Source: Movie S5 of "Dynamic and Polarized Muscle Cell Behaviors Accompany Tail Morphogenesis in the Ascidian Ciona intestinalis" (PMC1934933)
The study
The authors image living Ciona embryos carrying fluorescent proteins in muscle nuclei or membranes, and compare muscle cell position and shape in wild type embryos and in embryos with perturbed muscle development during the tailbud stages.

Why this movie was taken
It is the perturbed counterpart of a wild type nuclear-tracking movie. One living embryo was co-electroporated with sna>Bix, which misexpresses the Xenopus transcription factor Bix1 in muscle precursors, and Tbx6b>H2B-GFP, which labels muscle cell nuclei (green). Nuclei chosen for tracking are false-coloured, one colour per nucleus; the colours carry no other meaning. The grey image appears to be transmitted light. Single panel, confocal time-lapse, 28 frames; the printed clock (h:min:s) runs from 0 to 1:07:30, so about 2.5 min per frame if evenly spaced. No scale bar in the frames. The embryo can shift within the field.

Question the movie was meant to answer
How do the positions of individual muscle nuclei, and the distances between neighbouring nuclei, behave over time in an embryo expressing Bix1 in its muscle?

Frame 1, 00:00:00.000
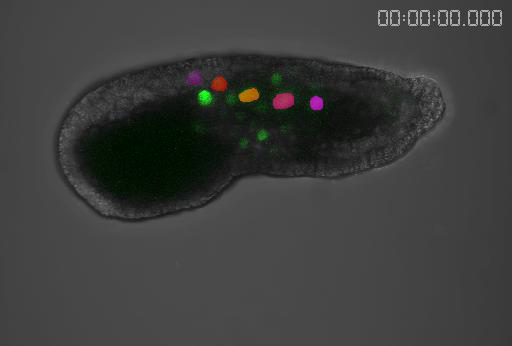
This is a *Ciona* tailbud embryo in side view, with a trunk full of opaque, yolky endoderm and a short, blunt tail set off from it by a ventral notch. In normal embryos, a band of muscle cells flanks the notochord on each side of the tail, 18 per band. These cells make their last division at the neurula stage (PMC8688927), so the tail lengthens as notochord cells intercalate and tissues reshape, and muscle cells must change shape and position with it. Whether they are carried passively or contribute actively is less obvious.

Bix1, a *Xenopus* mesendodermal regulator driven here by the *sna* enhancer, should disturb the muscle programme after lineage specification. Tracking nuclei tests whether neighbours still spread along the tail.

The Tbx6b reporter has been active in these cells, so they took on at least an early muscle-lineage state, although stable H2B-GFP cannot show that differentiation continues. Two tracked nuclei and one bright H2B-GFP nucleus that was not marked for tracking crowd near the trunk–tail junction, while three more tracked nuclei form a looser file reaching about mid-tail. Fainter nuclei lie dorsal and ventral to that file, probably in other rows or deeper. The distal tail shows no clear labelled nuclei, which could reflect mosaic electroporation, focal depth or misplaced muscle; one frame cannot separate these.

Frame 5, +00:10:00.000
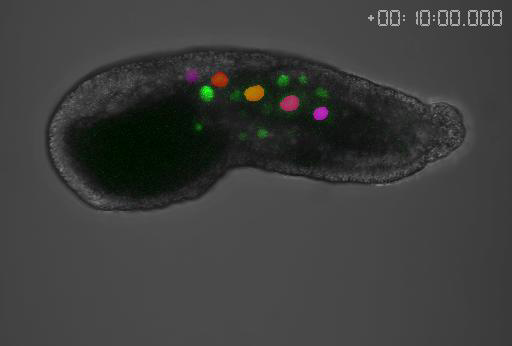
The tail keeps elongating and bends ventrally, so Bix1 misexpression has not stopped axial morphogenesis. Notch to tip lengthens by roughly a tenth and the tip drops ventrally, while the notch itself shifts only slightly. Notochord intercalation and cell elongation probably supply much of this extension, though these frames do not resolve notochord cells.

The muscle nuclei share in it unevenly. The gap between the junction cluster and the first nucleus of the file widens most, by about 14%, the middle gap by about 7%, and the last gap not at all. The junction cluster also loosens: its most trunkward nucleus falls behind the nucleus nearest the file by about a tenth. The file tilts about ten degrees ventrally with the tail, and all five tracked nuclei keep their order, as expected if cells are carried with the tissue. The tail beyond the last tracked nucleus also lengthens, so growth is not matched by even spreading of these cells.

More H2B-GFP nuclei become distinct dorsal to the file as some ventral ones fade, which fits a slight roll or focal shift better than new expression. No nucleus visibly divides.

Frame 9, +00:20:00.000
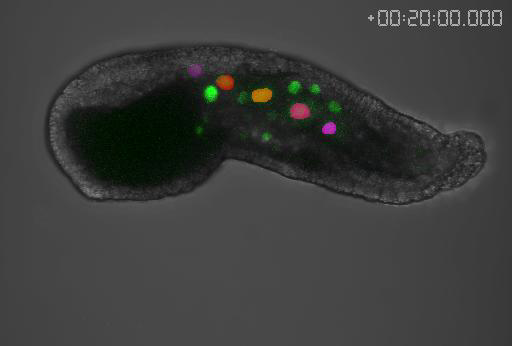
The tail keeps extending, and the muscle nuclei follow only partly. Notch to tip grows by roughly a tenth again, and the stretch beyond the last tracked nucleus gains about as much, whereas the run from the junction cluster to that nucleus gains only about 7%. Most of this comes from one gap, between the first two nuclei of the file, which widens by about 12% after a smaller gain earlier; the gap on either side of it gains only a few percent. Within the junction cluster, the most trunkward nucleus drops a further tenth or more behind the other two. All tracked nuclei keep their order, so the muscle cells are probably being carried and stretched unevenly with the tissue rather than rearranging among themselves.

Elongation is steady, but the file holds its tilt until about 12:30 and then swings ventrally at about three degrees per frame, as the angle at the notch sharpens. An imbalance in tension or growth between dorsal and ventral tissues could bend the tail, and a slight shift of the whole embryo may add to it. The dorsal nuclei also swing with the tail while staying close together. No nucleus visibly divides.

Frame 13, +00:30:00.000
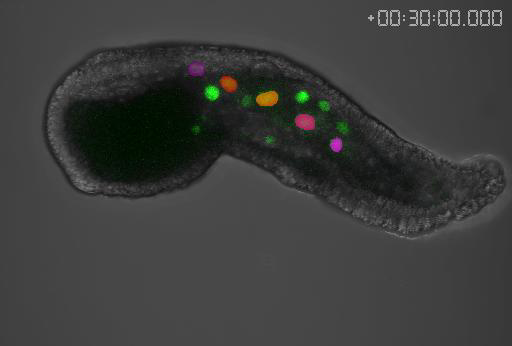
The tail is still extending and bending ventrally, and the muscle nuclei now keep pace with it. The tail gains roughly 9% from notch to tip, and the run from the junction cluster to the last tracked nucleus gains about the same. All three gaps in that run widen, by roughly 5–12%, including the two that had gained only a few percent and with the last gap now leading, so the lag in the last note was temporary rather than a fixed failure to spread. The end nuclei of the dorsal group separate by about a tenth, while its distal nucleus draws about a tenth nearer to the end of the file.

Both the spreading and the bend build gradually over the interval. The file swings about eight degrees ventrally, in unchanged order and with no visible division, and the most trunkward nucleus, staying almost in place, is left about a tenth farther behind. This fits cells being stretched along with the elongating axis, probably driven largely by the notochord, more than cells intercalating. It does not show that Bix1-expressing muscle is passive: nuclei do not reveal cell shape or force, and wild-type spacing is needed for comparison. Changing tilt could also alter the apparent gaps.

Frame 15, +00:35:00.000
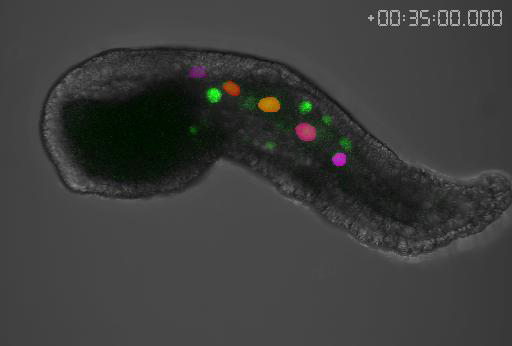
The tail keeps lengthening and bending ventrally near the trunk, while its distal part now turns dorsally, giving a shallow S. The muscle nuclei keep roughly in step: notch to tip gains at least 3%, with the tip now at the frame edge, and the run from the junction cluster to the last tracked nucleus gains about 5%. Most of that gain is in the last gap, which widens by about a tenth. The middle gap gains only a few percent, and the first is flat. Different gaps have led in different intervals, which suggests locally varying strain.

The end nuclei of the dorsal row also separate by about 6% along the axis. Its trunkward nucleus stays as far from the file as before, but its distal nucleus comes slightly closer to the file's end. The rows still move together without exchanging places, so tissue stretching remains likelier than intercalation. The file tilts a further four degrees or so at an even pace; part of the downward movement is the whole embryo settling, since the notch shifts too.

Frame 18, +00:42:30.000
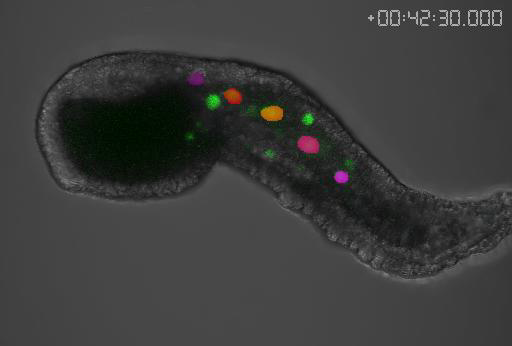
The muscle nuclei keep spreading along the tail, now about evenly. The three gaps from the junction cluster to the last tracked nucleus each widen by about 5–6%, so the distal lead of the last interval does not persist. The junction cluster also opens slightly: its most trunkward nucleus falls a further 7% or so behind the nucleus nearest the file, while the other two stay close. Strain therefore reaches the cells beside the yolky trunk as well. The first and last visible nuclei of the dorsal row separate by rather more than a tenth.

The file tilts about five degrees further, while later descent includes settling of the whole embryo. The trunkward end of the dorsal row stays as far from the file as before, but the distal end closes on the file's last nucleus by more than a tenth. The order holds, so the two rows probably deform together while narrowing at their distal end. The tip has left the view, so total tail growth can no longer be measured.

A middle dorsal nucleus fades as faint ventral ones appear, more likely a slight roll or focal shift than loss of H2B-GFP.

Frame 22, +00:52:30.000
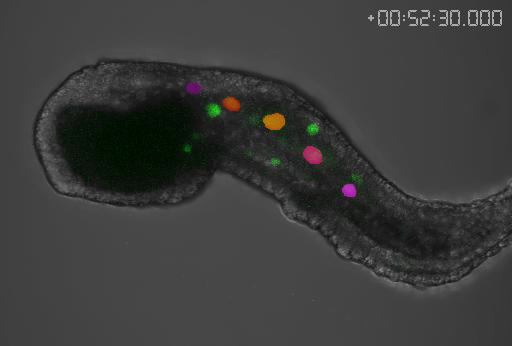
The muscle nuclei keep separating along the tail, but the ventral swing of the labelled region has paused. The file's tilt is nearly unchanged, and its descent comes mostly from the whole embryo settling, since the notch drops too. Axial stretching can therefore continue without further bending here.

The two gaps nearer the trunk widen by about 6% and the last by about 11%. The last gap leads after an interval of even spreading, and gains mostly in the second half. The two end nuclei of the dorsal row also separate by nearly a tenth, in unchanged order, with the distal one edging a little nearer to the file. Spacing within the junction cluster rises by only a few percent, so in this interval separation is least beside the yolky trunk and greatest distally.

This suggests tissue-wide elongation, probably driven by the notochord, stretching Bix1-misexpressing muscle without neighbour exchange. Nuclei alone cannot show how much those cells contribute or whether they elongate normally. No nucleus visibly divides.

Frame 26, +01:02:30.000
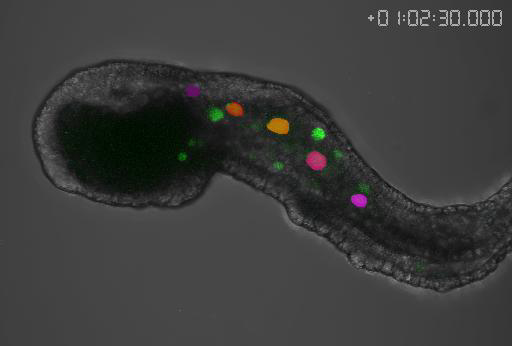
Separation of the muscle nuclei is now concentrated at the distal end of the labelled row. The last gap in the file widens steadily by about 16%, its largest gain in any interval so far, while the two gaps nearer the trunk stay nearly flat. At the junction, the most trunkward nucleus holds near the trunk as the other two in its cluster move slightly tailward, opening that space by about 6%, little more than frame-to-frame jitter. Strain is therefore strongly local: the distal pair is still being pulled apart while the cells just ahead of it have almost stopped separating.

The end nuclei of the dorsal row spread by roughly a tenth alongside the last gap. The distal one holds its place along the axis beside the file's last nucleus but sits about a tenth closer to it, so adjacent rows probably still stretch together and narrow here. Order, tilt and number of tracked nuclei are unchanged. The dorsal nucleus that had faded reappears between the row's ends, supporting a focal shift or roll over loss of H2B-GFP; slight roll could also contribute to the closing of the rows. Bix1-misexpressing muscle thus still spreads without visible neighbour exchange.

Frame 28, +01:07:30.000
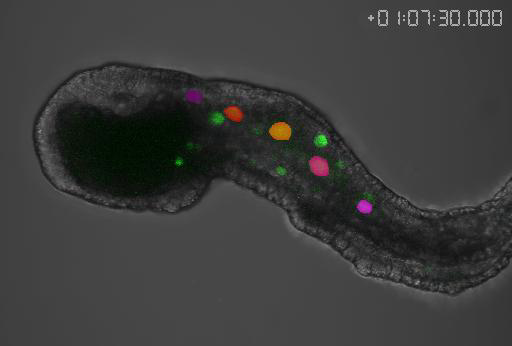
The tail muscle nuclei have nearly stopped separating in this last, short interval. The last gap in the file gains about 4%, nearly all in the first half, and the middle gap stays flat. The gap between the junction cluster and the file appears to widen by several percent, but only because the cluster's tailward nucleus slips slightly back toward its neighbours; measured from the other nucleus of that close pair, the distance to the file is unchanged. The shift is small enough to be roll or local fluctuation rather than stretch. The end nuclei of the dorsal row spread by about 3%. Tilt is unchanged, and the downward shift is mostly the whole embryo settling.

Over the whole movie the file keeps its order with no visible division. Its last gap has widened by about 80% and the two gaps nearer the trunk by about half. Bix1-misexpressing muscle was therefore probably stretched, unevenly, with the elongating tail. Whether it spread less than normal muscle needs the wild-type tracks.

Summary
In the *Ciona* tail, muscle flanks the notochord. In normal embryos, notochord intercalation and then cell elongation supply much of the lengthening, and muscle cells, which last divide at the neurula stage (PMC8688927), must change shape and position with it. Bix1 misexpression did not block elongation. The tail gained about a third from notch to tip by 35:00, before the tip left the view. It bent ventrally near the trunk, nearly all before 42:30.

The five tracked muscle nuclei kept their order, with no visible division. From 0 to 1:07:30, the gaps along the file widened by about 50%, 50% and 80% from trunk to tip, at uneven rates. The junction cluster opened too, mostly in the first 42 minutes: its most trunkward nucleus moved about 70% farther from the nucleus nearest the file, while that nucleus and a bright untracked one stayed close. From 20:00 the distal ends of the dorsal row and file drew steadily together. The cells were probably stretched with the elongating tissue, though nuclei cannot show who generates the force.

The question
The movie answers partly. Tracked nuclei moved apart along the tail without exchanging places, and the run from the junction cluster to the last nucleus lengthened by about 60%. At 20:00 the distal gap had barely changed while the others had widened by about a fifth; by 52:30 it had caught up, and by 1:07:30 it led.

In the wild-type tracking movie, five nuclei of the dorsal row spread faster and more evenly: each gap at least doubled, and the run grew about 2.2-fold in 64 minutes (about 1.7-fold by 36 minutes, against 1.3-fold here by 35:00). Reduced spreading is therefore likely in this Bix1 embryo. With one embryo of each kind, possibly different starting stages and no Bix1 readout in each cell, it is not proven.

These are projected distances, so roll and tilt add error. A faint nucleus lies between two tracked ones, so not every measured pair need be immediate neighbours.

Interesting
1. Two small H2B-GFP nuclei beside the trunk endoderm lie on the trunk side of the notch. From 20:00 to 1:07:30 the clearer one moves trunkward by about one muscle-nucleus diameter, measured against the notch or the most trunkward tracked nucleus; much of its separation from the tail nuclei is their own tailward movement. They could be trunk ventral cells, heart and pharyngeal muscle precursors that migrate between ventral epidermis and trunk endoderm (PMC6320373). A similar pair lies near the trunk–tail border in the wild-type movie. Identity is a guess. Test: co-label with a Mesp or FoxF reporter and image in three dimensions.

2. The distal ends of the dorsal row and file approach to about half their separation between 20:00 and 1:07:30, while their trunkward ends stay as far apart. Muscle might narrow across the axis as it lengthens, without exchanging neighbours. Moderate confidence, since roll could mimic this. Test: membrane labelling and three-dimensional tracking.

3. The tail becomes S-shaped, curving ventrally near the trunk and dorsally beyond the last tracked nucleus, where labelled nuclei are scarce. The wild-type embryo's tail instead keeps one ventral curve, with labelled nuclei near the tip, although a different enhancer may label those. Uneven muscle or notochord mechanics could cause the difference. The shape is clear; the cause is unknown. Test: compare more siblings and map muscle and notochord along each curve.

